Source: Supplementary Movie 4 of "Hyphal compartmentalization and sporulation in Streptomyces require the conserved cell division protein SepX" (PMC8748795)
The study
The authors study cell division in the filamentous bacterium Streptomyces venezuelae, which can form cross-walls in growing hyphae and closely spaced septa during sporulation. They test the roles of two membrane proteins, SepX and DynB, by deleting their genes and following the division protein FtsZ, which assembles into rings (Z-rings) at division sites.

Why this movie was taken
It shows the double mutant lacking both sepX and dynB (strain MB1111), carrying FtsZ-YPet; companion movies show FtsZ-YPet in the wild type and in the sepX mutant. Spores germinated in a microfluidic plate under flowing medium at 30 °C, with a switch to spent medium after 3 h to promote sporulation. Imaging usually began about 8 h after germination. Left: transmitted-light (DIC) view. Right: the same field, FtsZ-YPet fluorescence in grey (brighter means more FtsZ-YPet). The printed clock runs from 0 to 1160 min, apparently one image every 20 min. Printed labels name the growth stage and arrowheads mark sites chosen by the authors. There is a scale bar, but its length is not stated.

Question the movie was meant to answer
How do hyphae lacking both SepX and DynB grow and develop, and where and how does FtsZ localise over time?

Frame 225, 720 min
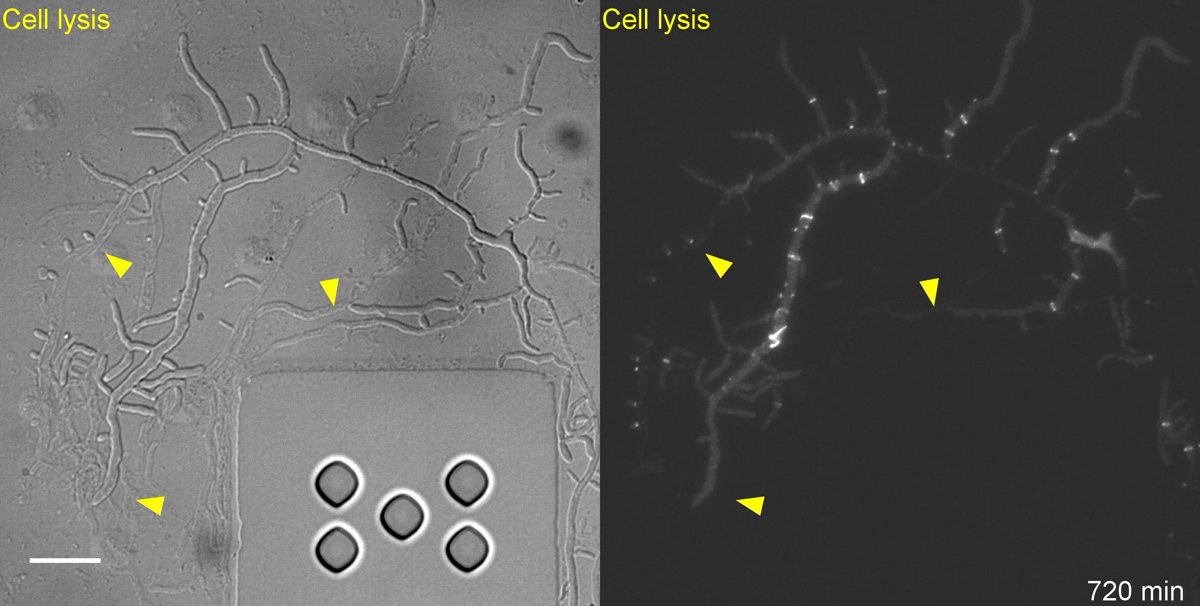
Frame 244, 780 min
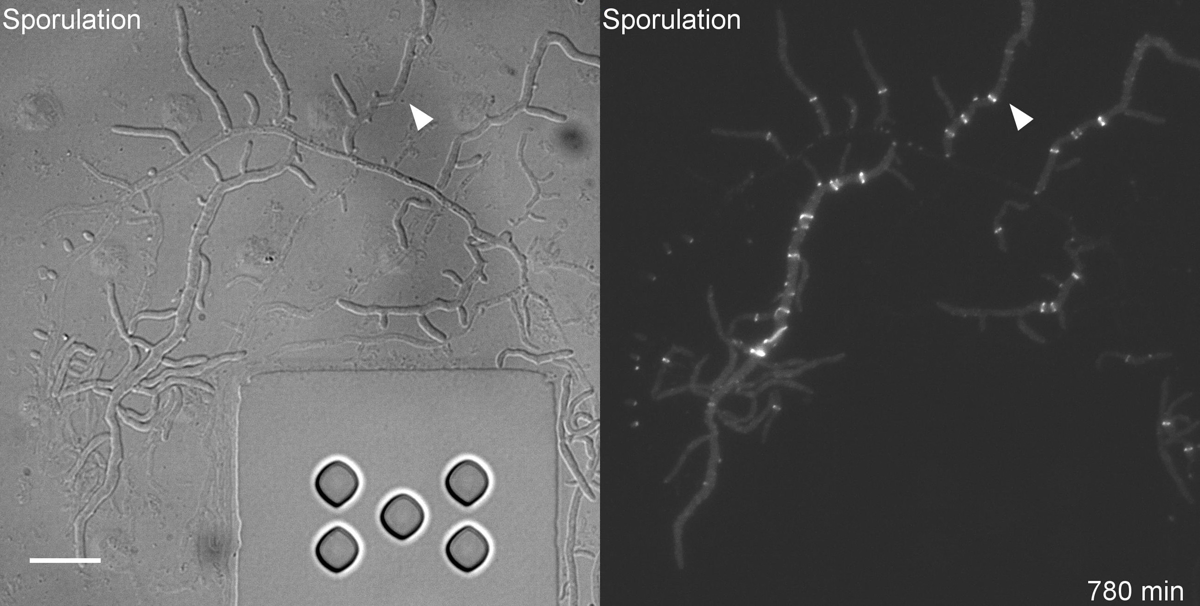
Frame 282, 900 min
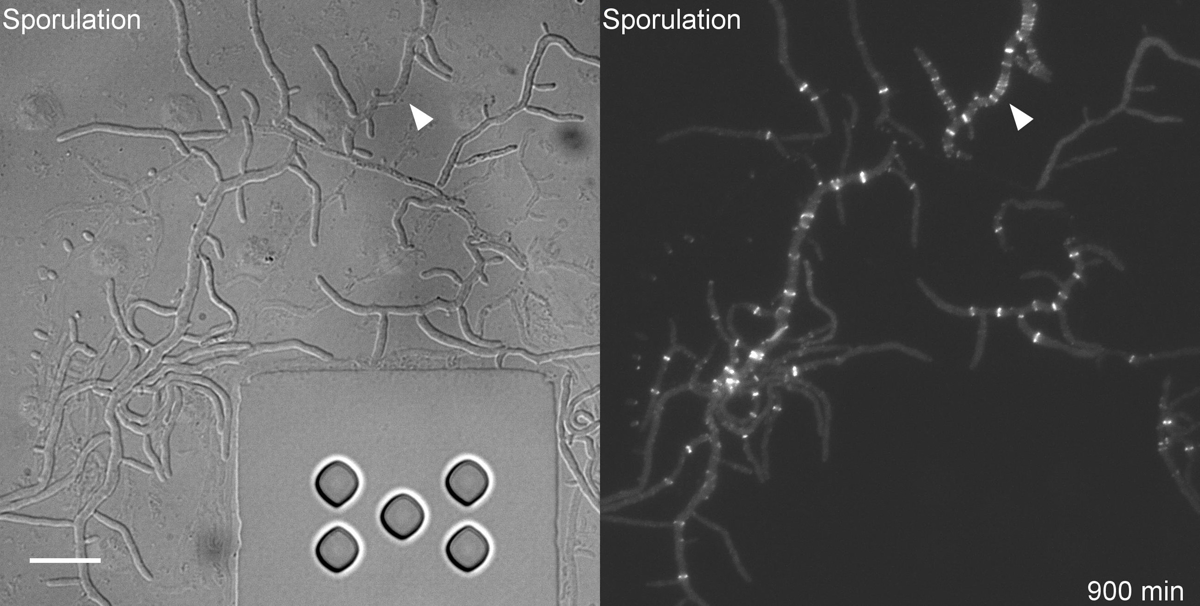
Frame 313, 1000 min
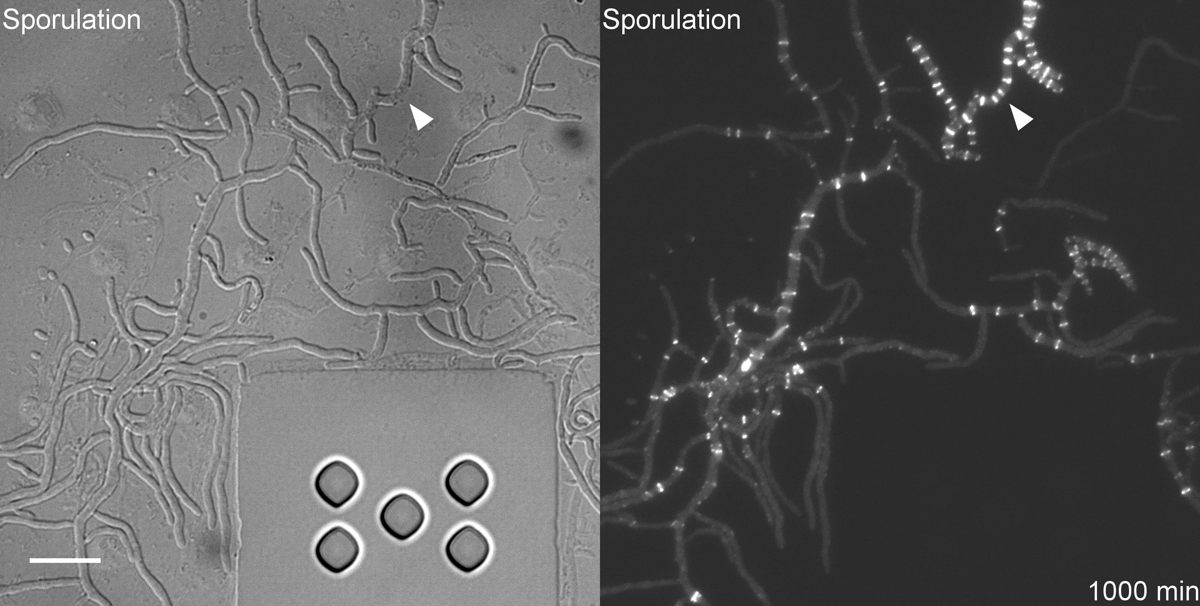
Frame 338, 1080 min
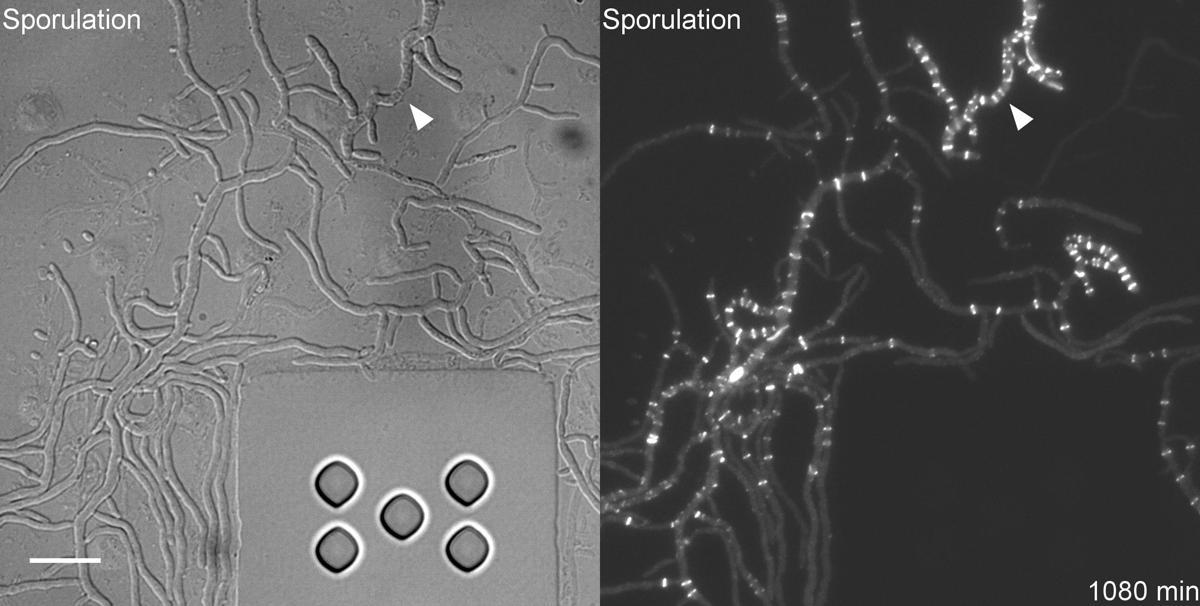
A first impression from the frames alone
A dense FtsZ mass creeps tipward for about five hours while rings upstream in the same hypha stay put. Seen: at 780 min the dense mass sits at the end of the axial filament. By 1080 min it lies clearly farther toward the tip and a gap has opened between the two, while the filament's upstream end and the bands behind it hardly move. An earlier cluster, in the branch the authors later mark for lysis, also shifts tipward from about 400 to 620 min, past a hyphal bend that stays in place. Established: Streptomyces extends only at its tips, so older lateral wall should not carry anchored material forward. Inference: FtsZ that has lost membrane anchoring may be carried by cytoplasmic flow toward growing tips, by biased treadmilling, or by pushing from chromosomes. SepX/DynB may thus be needed to hold a site along the axis as well as to align filaments. The left hypha's first cluster instead spreads partly toward the base, so direction may vary. Fragments seen at 860-900 min also make the mass's identity over time less than certain.

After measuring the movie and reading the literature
Some division rings drift tipward in SepX-lacking hyphae
In Streptomyces threads lacking SepX, with or without DynB, some assemblies of the division protein FtsZ slide along the thread for hours, more often toward the tip than away from it among those we followed, while other rings in the same thread stay still; why they move is untested.

What is untested comes first. Nothing here shows what moves the rings: there is no flow tracer, chromosome marker or fast imaging. The wild-type comparison is thin, and Supplementary Fig. 4d,e was not opened before the calls ran out.

The movement itself is there. Streptomyces extends only at tips, so material fixed to older wall should stay put. In one double-mutant hypha a dense FtsZ mass splits from an existing ring at about 640 min and travels about 9 µm tipward by 1080 min, first at about 2.3 and then about 0.8 µm/h. Its parent ring, two other upstream rings, the basal end of the axial filament and a ring ahead of it stay in place. Posts drift less than 0.7 px. Stage drift and wall growth do not explain it. Fragments at 840-1020 min form a faster second front, in a hypha that overlapping branches leave uncertain.

Direction is a bias at most. Of 5 measured movers in this movie, 4 went tipward and 1 baseward, and most spots did not move. In the sepX single mutant 4 of 4 traced rings in 3 chosen hyphae went tipward at roughly 5-17 µm/h past fixed branch points. In wild type, 2 of 2 rings in 1 hypha stayed within about 0.3 µm/h, but no fast-growing tip was followed there.

Several measurements weaken the contrast. Automatic sepX tracks went down the image in 25 of 38 cases and up in 13, without tip assignment; 25 of 87 wild-type tracks counted as movers, many probably false links but unchecked. Spot persistence after 60 min hardly differed: 0.70 wild type, 0.65 sepX, 0.66 double.

For cause, carriage with hyphal contents toward tips (about 40%) is supported by similar speeds of two rings about 30 µm apart and by rings being slower than tips. It is opposed by the different speeds of the mass and second front. Growth or treadmilling of FtsZ bundles (about 35%) fits the fixed basal end. Since the sepX mutant alone shows movement, and the authors say dynB is not expressed in vegetative hyphae, a joint SepX-DynB requirement is not supported there.

The paper already says that such structures 'continued to migrate in growing hyphae', citing this movie, and marks migrating rings in Fig. 6g-h. Outside it, guided ring movement is known in Streptococcus pneumoniae. What is added is speed, direction counts and still rings beside moving ones, from a few hyphae chosen by eye.

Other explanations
1. Growth or treadmilling of FtsZ bundles, about 35%. For: fixed basal end with an advancing front; the mass splits from a ring that stays; rings remain along the second front; neighbouring speeds differ. Against: nothing known to us orients axial treadmilling to the tip, and compact rings in Movie 3 appear to move whole. May act with flow.
2. Stepwise disassembly and reassembly, or overlapping branches, about 15%. The mass is continuous through 22 images, but 20-min sampling cannot exclude it; for the fragments, overlap is a real possibility.
3. Pushing by chromosomes, not separable from flow here: no DNA marker.
4. Wall growth between marks, under 3%: still marks on both sides of the mass and fixed branch points in DIC.
5. Stage drift, under 1%: posts move less than 0.7 px.
6. Random direction: not excluded statistically. Hand-traced counts are 8 of 9 tipward over the two mutant movies (4 of 4 and 4 of 5), chosen by eye and not all independent. In the automatic sepX tracks 25 of 38 movers went down the image and 13 up; these were not assigned to hyphal tips and include false links.

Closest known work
PMC8748795 (source, opened): nearest. Same movie, migration already stated for both mutants. Left as new: direction counts, speeds, and still rings beside moving ones.
PMC6386697 (passages opened): Streptococcus pneumoniae nascent FtsZ rings move outward along the cell with MapZ; 'streaming' in its absence. Same: rings moving along the cell axis. Different: guided, normal, short range, in an ovoid coccus.
PMC7968930 (passages opened): SepH and FtsZ kymographs in S. venezuelae; no axial migration in the passages read.
PMC11481543 (passages opened): misplaced FtsZ rings in a cglA mutant; no migration in the passages read.
PMC8061694 and PMC5157956: search hits only, not opened.

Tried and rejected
Narrow-radius tracker: movers 8 of 70 double, 3 of 20 sepX, 0 of 51 wild type. It misses fast sepX rings that jump 15-30 px per image, so its wild-type zero cannot exclude fast wild-type movers.
Wide-radius tracker: movers 9 of 67 double (all down the image), 38 of 110 sepX (25 down, 13 up), 25 of 87 wild type. The wild-type count goes against a clean contrast; many look like false links in bundles, but they were not checked one by one.
Spot persistence, bright spots: after 20 min 0.82 wild type, 0.60 sepX, 0.80 double; after 60 min 0.70, 0.65, 0.66. Chance at most 0.05. The 60-min values barely separate the strains, and the double mutant is close to wild type; sporulation ladders contaminate the measure.
Automatic follower: on sepX H1 it locked onto dim spots and gave 5.8 then 2.6 µm/h; the kymograph and a linked track (15 µm/h, 100-210 min) disagree, so those numbers are dropped. On H4 the second half also departs from the bright line. It returned no result for the leading branch-3 ring.
FtsZ content of the mass: saturated, not measured.

